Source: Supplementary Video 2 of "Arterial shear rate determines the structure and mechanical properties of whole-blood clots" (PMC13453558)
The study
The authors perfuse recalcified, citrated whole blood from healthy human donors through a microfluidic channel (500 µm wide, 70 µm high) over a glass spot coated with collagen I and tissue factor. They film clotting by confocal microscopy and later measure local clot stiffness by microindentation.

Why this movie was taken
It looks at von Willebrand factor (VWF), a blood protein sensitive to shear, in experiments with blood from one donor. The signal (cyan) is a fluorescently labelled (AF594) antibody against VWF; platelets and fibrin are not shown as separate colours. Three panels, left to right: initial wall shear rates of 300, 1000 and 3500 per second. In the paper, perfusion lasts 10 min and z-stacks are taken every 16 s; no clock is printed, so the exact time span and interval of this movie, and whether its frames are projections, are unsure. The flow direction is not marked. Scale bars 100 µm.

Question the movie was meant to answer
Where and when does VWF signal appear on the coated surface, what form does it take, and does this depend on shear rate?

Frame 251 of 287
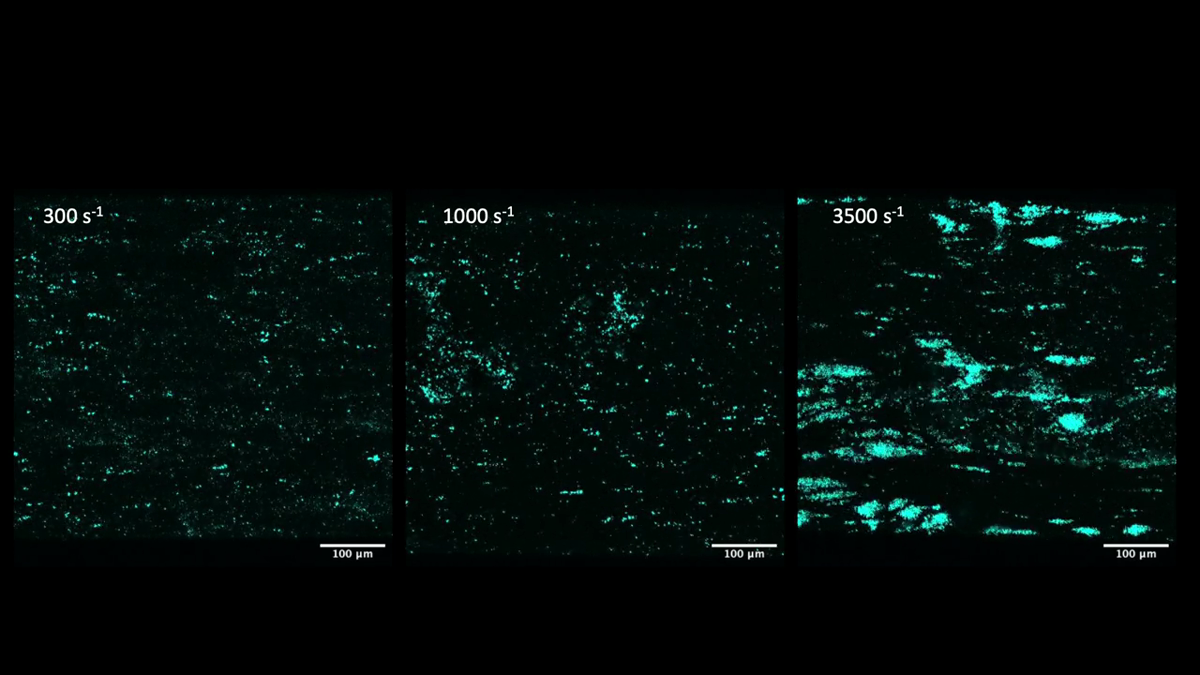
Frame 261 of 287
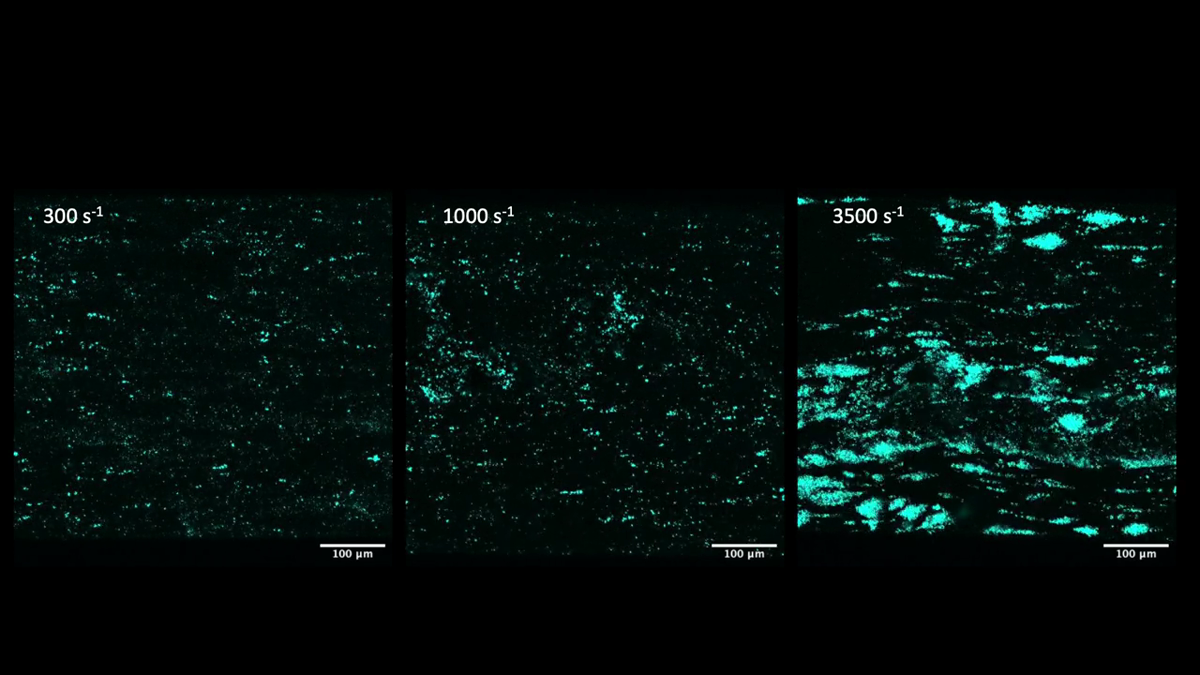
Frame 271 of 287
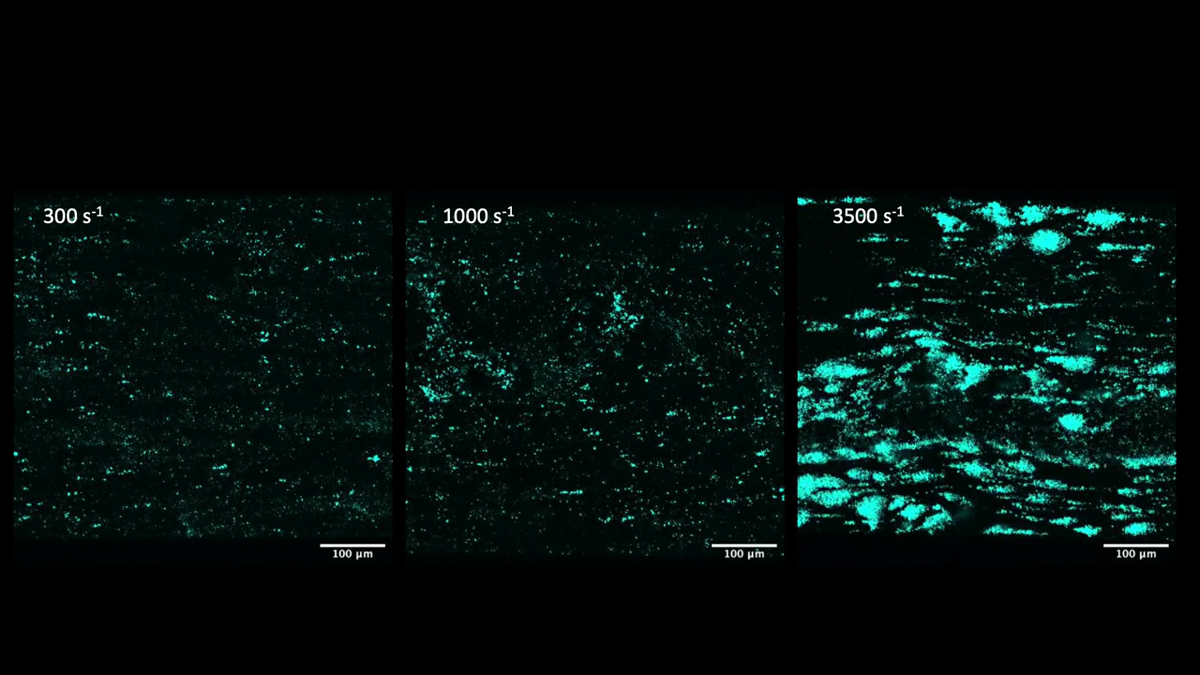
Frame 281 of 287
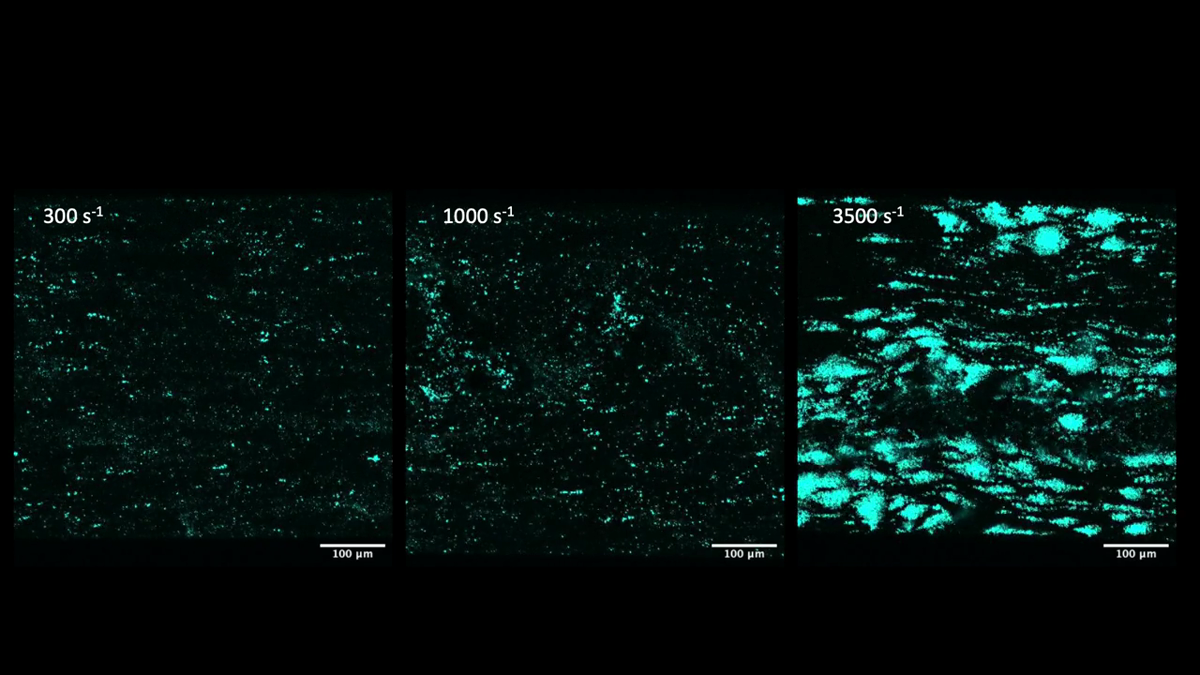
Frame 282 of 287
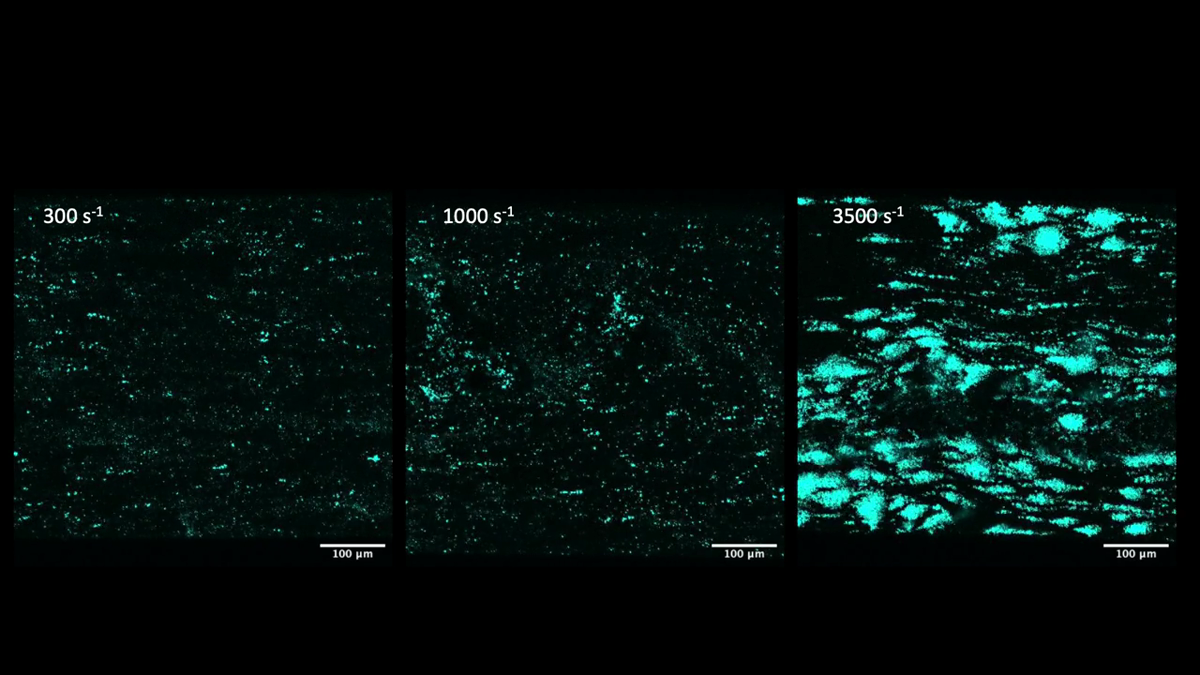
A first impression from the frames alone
A fine VWF haze appears at 3500 s⁻¹, then the same area becomes VWF-poor. Fine dim puncta spread through this area by 251. They thin by 261-271, and by 281 the zone is nearly dark, although VWF rises almost everywhere else. At 300 and 1000 s⁻¹ the comparable haze persists once formed. The haze may mark the first surface layer of a clot that then thickens. If so, fibrin, platelets or trapped cells could bury the early VWF, lift it out of focus or block antibody. Erosion, or ADAMTS13 cleavage of stretched VWF, would be a different and more surprising explanation. The frames show appearance and loss of signal; the cause is inference.

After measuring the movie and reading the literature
Early VWF patch dims; cause not settled
In one clot formed at very high flow, a faint carpet of the clotting protein VWF appears in one patch and then dims while most of its spots stay in place, and the movie cannot tell whether the view became blocked, the dye faded, or the protein was lost.

What cannot be tested comes first: the only 3500/s clot labelled for VWF has no z-stack, brightfield, fibrin or platelet channel in the files, and no other movie shows VWF. The finding rests on one patch in one clot.

In that patch, a fine VWF haze spreads through a mid-channel band at about six minutes (clock inferred) and then weakens while VWF keeps accumulating on both sides. This is seen and is more than noise: 26 of 30 tiles in the patch end below their peak, against 5 of 82 control tiles. The fall is modest, about 30% in the left box and 21% in the right, so 'nearly dark' overstates it. Early VWF clusters at 1000/s also fade; spots at 300/s hold steady.

The signal mostly dims where it stands. Of 100 puncta, 41 lose more than half their brightness but only 9 vanish, and the pattern matches itself well above shifted controls while its amplitude shrinks. Wholesale tearing-off would look different. Some rearrangement remains, and fading is patchy: 3 of 12 later spots fade.

The cause is untested. I first favoured a thickening screen of fibrin and red cells, partly because spots seemed to blur. Recentring each spot removed that difference: control spots broaden as much or more. The 3500/s platelet/fibrin movie, mmc6, also loses signal locally, but reads both ways. Its losing pixels darken in brightfield, as a poorer light path predicts. Yet loss is greater where fibrin rises less, is unrelated to brightfield stillness, and the fine cell pattern does not persist, so detachment is possible there; the big fibrin drop is largely one field-wide step. The 1000/s movie has heavy fibrin and almost no platelet loss. Maximum projections also mean that a far-side cover could not dim VWF.

Optical hiding therefore falls to about 0.40, still the leading reading, with bleaching near 0.20, erosion 0.15, contraction or access 0.15 and cleavage 0.10. Bleaching is argued against by the steady 300/s spots, if laser power was equal.

All six source figures were opened. Fig 3A prints the end-point with the dark zone; none plots VWF over time, and the passages read do not mention the loss. The nearest opened papers are the source and a porcine high-shear study noting light absorption by red cells. What is left as new is one time course without a cause. The original z-stacks, with fibrin and brightfield, would decide it.

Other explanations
(a) Photobleaching without renewal in a sealed patch, about 0.20. For: in-place dimming without extra blur fits. Against: 300/s spots hold 0.98 and 1000/s mid-time spots 1.00 (equal laser power not known); median spot loss speeds up late; of spots new at frame 258 only 3 of 12 fade. Early 1000/s spots do fade to 0.79, which counts for it. (b) Partial erosion or embolisation, about 0.15. For: paper reports detachment in 6 of 16 clots at 3500/s; mmc6 does not exclude it; 9 of 100 puncta vanish and haze pattern correlation falls to 0.41 over frames 258-283. Against: correlation decay also occurs in growing control fields (0.51-0.61); most puncta remain; reported detachment was before fibrin. (c) Cleavage of VWF (ADAMTS13, plasmin, thrombin), about 0.10. In-place dimming without extra blur fits it too; no inhibitor data; VWF strings beside the patch grow. (d) Contraction, lifting, or reduced antibody access, about 0.15. Drift of 1-2 px fits slow deformation; poor access would stop gain, not remove bound label. Global display, drift or splice artefacts rejected: other zones rise in the same steps.

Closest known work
Nearest opened: PMC13453558 (source): same clot and end-point image; reports 3500/s platelet wash-off before fibrin. Left as new: only the time course of one VWF patch rising then dimming around and after fibrin onset, n=1, cause unknown. PMC7596481 (opened as passages): high-shear collagen thrombi, notes red cells absorb light and discusses clot shrinkage; shares two rivals, but porcine blood and transmitted light, with no VWF labelling in the passages read. Not opened, search abstracts only: PMC9298929 (red-cell-rich and platelet-rich areas in stroke thrombi); PMC3323834 (proteases cleave VWF under flow); PMC6795907 (scattering and absorption limit imaging depth). Eight searches used; none returned local VWF fading in a growing clot; that is a limited search, not proof of absence.

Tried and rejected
Held frames and loops identified, so smoothness is not independent sampling. Field drift, gain change and saturation rejected as causes. Regression to the mean checked with same-rule controls. My own extra-blur claim rejected by recentring. My claim that the mmc6 cell mass stays in place rejected by pattern correlation, and the mmc6 fibrin drop set aside as largely one field-wide step; brightfield there had darkened earlier, while fibrin was still rising. Only 3 spots qualified for a 1000/s blur test, too few to use. Values of 1.0 in mmc4-6 stillness are held frames. The first mmc script ran out of memory and was redone. 'Artefact' is the most likely class (optical hiding plus bleaching, about 0.60 together), not a proven one.

